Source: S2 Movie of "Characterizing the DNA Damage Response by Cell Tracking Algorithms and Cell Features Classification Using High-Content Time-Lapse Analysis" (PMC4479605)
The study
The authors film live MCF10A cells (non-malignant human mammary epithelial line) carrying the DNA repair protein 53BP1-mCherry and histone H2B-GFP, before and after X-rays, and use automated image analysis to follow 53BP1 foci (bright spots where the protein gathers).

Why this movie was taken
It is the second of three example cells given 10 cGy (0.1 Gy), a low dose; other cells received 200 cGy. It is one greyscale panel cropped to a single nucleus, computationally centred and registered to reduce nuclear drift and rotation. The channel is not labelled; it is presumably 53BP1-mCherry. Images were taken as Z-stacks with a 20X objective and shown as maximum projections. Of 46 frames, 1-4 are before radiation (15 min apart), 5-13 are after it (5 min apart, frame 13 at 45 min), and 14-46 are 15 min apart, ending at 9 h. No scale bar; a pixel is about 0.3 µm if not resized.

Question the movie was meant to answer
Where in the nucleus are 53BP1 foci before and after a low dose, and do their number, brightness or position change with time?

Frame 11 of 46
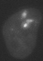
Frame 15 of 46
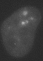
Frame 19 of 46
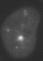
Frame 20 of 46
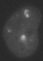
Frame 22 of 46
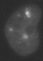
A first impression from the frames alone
Near-synchronous collapse of separate 53BP1 foci, then a reset with a new dominant site. Frames: the edge, deep and inner foci all fade between 45 and about 105 min after the dose. Frame 17 has almost no large focus, while the nucleoplasm recovers and a small sharp speck stays visible. A strong central focus (frame 19) and a regained edge focus (frame 20) follow. The foci differ in age, one predating the dose, so independent repair would not be expected to finish together. Inference: a nucleus-wide switch may release 53BP1, such as a drop in ATM or ubiquitin signalling or a cell-cycle transition. In other work 53BP1 nuclear bodies dissolve around S-phase entry and replication. A late central focus would then fit a replication-linked lesion.

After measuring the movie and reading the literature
Three neighbouring repair spots fade together, not nucleus-wide
After a low X-ray dose, three neighbouring large spots of the repair protein 53BP1 in one cell faded at nearly the same time, but other spots in that nucleus grew meanwhile, so a nucleus-wide release is unlikely and whether the three were linked or merely coincided cannot be told from one cell.

53BP1 gathers at broken DNA and leaves when repair signalling ends. In this one nucleus, given 0.1 Gy, all three large foci faded between 60 and 120 min. Their summed signal fell 82% by frame 17 while total nuclear signal stayed level and the nucleoplasm brightened, as if the protein returned there. Half-times were 79, 72 and 81 min. Defocus is unlikely: edge sharpness was steady, and the same test picks out blurred frames in S5.

Two results limit this. Inner and deep foci touch, and a peak finder counts them as one, so there are two separable units. And the fade was not nucleus-wide: a left focus and a lower speck grew, and a central focus began at 105 min and matched the old ones by 135 min. A general drop in ATM or ubiquitin signalling should have stopped these. That inference is not a test of signalling, which no reporter here shows.

My first reading was that foci of similar age end together. Testing it on the other 10 cGy cells cut its weight. One large focus in S3 and one in S1, both formed around the dose, do halve at 75-97 min. With the edge and deep foci that makes 4 of 6. The other two, both in S3, last to 246 min or beyond. Age is therefore not enough. Of two foci predating the dose, the one here was lost and the one in S1 stayed.

Chance is also strained. Among nine foci in S1 and S3, 0 of 84 triplets halve within 9 min. Counting two units instead, 1 of 36 pairs do and 4 of 36 do within 15 min (arithmetic on). The pool is small and the event was chosen after being seen. I keep ordinary, partly coincident resolution as likeliest (45%), with regional coupling next (28%). S-phase entry (12%) is known to disperse 53BP1 bodies (PMC5751214), but no cell-cycle marker exists and the edge focus soon re-formed in place. None of the five opened movies repeats the event clearly; S4 before frame 5 is ambiguous and S8 was only sampled.

The source paper plots resolving for populations (Fig 6) and shows this cell as a time projection (Fig 8F). Figs 3, 5, 7 and 9 do not address loss timing within a nucleus. Nearest outside work tracks single X-ray foci lasting mostly 20-80 min (PMC7555951). The deciding test is whether loss times cluster by distance or by birth time in many 0.1 Gy and sham cells with a PCNA or FUCCI marker.

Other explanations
1) Regional coupling (one repair neighbourhood or chromatin strand released together), about 28%. For: bead chain of inner and deep foci in frames 14-16, all three within about 12 px, and the triplet test. Against: S3 neighbouring foci part ways (246 min against never). No chromatin channel, so untested.
2) S-phase entry, about 12%. For: 53BP1 bodies are known to disappear in early to mid S (PMC5751214). Against: two of three foci formed around the dose; edge focus re-forms in place; no change of nuclear area in frames 13-19 (1395-1450 px). The needed PCNA or FUCCI marker is absent, so it cannot be run.
3) Nucleus-wide switch (ATM or ubiquitin), about 7%. Against: left and central foci and a speck grow during the fade. No signalling reporter, so not run directly.
4) Focal offset or projection artefact, about 3%: steady edge gradient, S5 blurred control. No Z-stacks to settle it fully.
5) Bleaching or scaling, below 1%. The rest, about 4%, unknown.

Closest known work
Nearest, opened: PMC4479605 (source): same cells and dose, resolving to background by population, limited repair domains; nothing on loss timing between foci of one nucleus. PMC7555951 (opened in passages): single 53BP1-GFP foci tracked after X-rays, most tracks 20-80 min, same order as here; the passages read do not ask about synchrony within a nucleus. PMC5751214 (opened in passages): 53BP1 bodies vanish in early to mid S. PMC5855741 (opened in passages): X-ray 53BP1 foci rise and decline within 75 min, by population. PMC6251881 (opened in passages): FUCCI with 53BP1 reporter after 4 Gy, no simultaneous loss in the passages read. PMC13486072 (search result only, not opened): focus number, not timing. What is left as new: one instance of neighbouring foci lost together while others in the nucleus grow.

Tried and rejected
Shared age as a full explanation: weakened, since 2 of 6 large foci of similar age at 10 cGy did not follow. Defocus: rejected by edge gradient with S5 control; the 20-80 edge-width version returned no values. Bleaching, saturation, duplicates: rejected. ROI leakage between inner and deep: jitter leaves half-times unchanged but cannot make them separate objects; the peak finder merges them. Total-signal dip elsewhere: the S5 dip at frames 19-22 coincides with blur and its frame-10 spike is a misregistered frame. S4 loses its large foci by frame 4 (focus excess 10.5 to 2.3) as small specks appear; not scored. Weak S1 foci (65 and 92 min) are near the detection limit and one regrows; they stay in the pool, which makes the chance test lenient. Late fixed ROIs mix the regrown edge focus with inner and were not used.

